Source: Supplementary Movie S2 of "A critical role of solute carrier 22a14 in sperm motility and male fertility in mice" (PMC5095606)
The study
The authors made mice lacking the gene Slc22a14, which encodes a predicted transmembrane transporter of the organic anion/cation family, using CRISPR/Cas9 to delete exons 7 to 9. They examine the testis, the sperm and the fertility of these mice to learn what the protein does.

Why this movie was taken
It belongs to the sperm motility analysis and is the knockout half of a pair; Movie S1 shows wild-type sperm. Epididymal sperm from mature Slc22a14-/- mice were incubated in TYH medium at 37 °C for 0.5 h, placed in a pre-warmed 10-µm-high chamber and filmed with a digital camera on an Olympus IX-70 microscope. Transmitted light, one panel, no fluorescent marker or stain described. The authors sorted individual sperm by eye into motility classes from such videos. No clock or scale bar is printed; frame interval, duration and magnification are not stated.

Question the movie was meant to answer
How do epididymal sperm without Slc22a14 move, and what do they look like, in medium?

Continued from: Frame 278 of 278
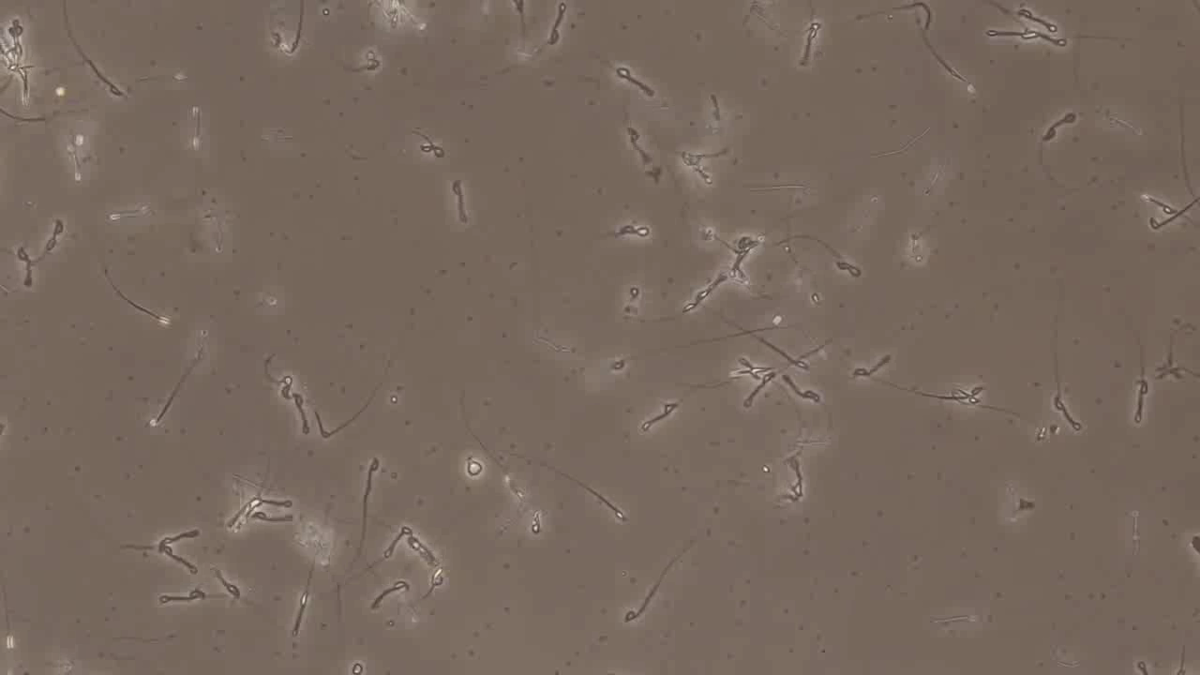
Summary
These mouse sperm lack Slc22a14. Dynein, powered by ATP, bends a flagellum built from a midpiece and a principal piece joined at the annulus. From frame 1 many cells had a knob or sharp tail angle, probably near the annulus. About half of the cells rocked, tumbled or swept in place and the rest hardly moved. The central short sperm tumbled around its nearly fixed knob throughout, about every 8 frames early and every 10 late, while its neighbours kept cycles of about 6 to 8 frames, so the slowing was not general. Free debris drifted slowly, rightward at first and upward late, so displacement alone is not swimming. By that test one long-tailed sperm near the upper left is the best swimmer: from about frame 60 to 213 it covered 7 to 8 rod lengths, largely against the drift. Another extended-tail sperm covered 5 to 6 rod lengths in frames 1–150, partly with the drift, sliding across a neighbour on the way. A hooked cell and a few short rods also travelled while rolling. There is no clock, so times are frame numbers.

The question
The movie answers this largely. Many Slc22a14-/- sperm have angulated or folded tails (frames 1 and 278). Most are immotile or only pivot, tumble or sweep in place (frames 25, 68, 196, 256). A few make slow progress (frames 55, 85, 129, 221). In the companion wild-type movie, attached cells mostly carry extended tails, with few knobbed rods, and many free cells beat across the field. One followed there covered about three rod lengths in 25 frames, partly with its own drift; the best mutant needed about 60, if the frame intervals match. The contrast supports a genotype effect, though each movie is one field. Speed in real units, beat frequency and class percentages are not given, and the movie does not show why the sperm swim badly: fold, low energy, adhesion and damage remain possible.

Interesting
1. Some displaced cells may only be carried. A curved, extended sperm at the lower left moved about three rod lengths tail-first between frames 1 and 208, and a sharply kinked sperm near it moved about as far by frame 278, turning from rightward to upward as the debris did. Confidence in passive drift is moderate. Tracking beads together with cells, and repeating with drift stopped, would test it.

2. Knobbed tails occur in tumbling, travelling and still cells, so the fold alone does not predict beating or travel. Confidence is moderate. Viability staining, single-cell ATP imaging, and demembranation followed by ATP reactivation would separate death, energy shortage and axonemal failure. Mice lacking annulus proteins such as SEPT4 show similar hairpin bending at the midpiece–principal piece junction (PMC11648301). If the fold straightens on demembranation, swelling caused it, pointing to poor volume regulation; annulus staining and electron microscopy would test a structural weakness.

3. Several sperm meet at or near their knobs, as in the far-left pair and lower clusters, yet one short rod left the lower cluster after frame 190 and swam on. Retained droplets or altered membranes might make this region weakly sticky, or folded tails may simply entangle. Confidence is low. Cluster counts against wild type at equal density, with droplet and membrane labels, would help.

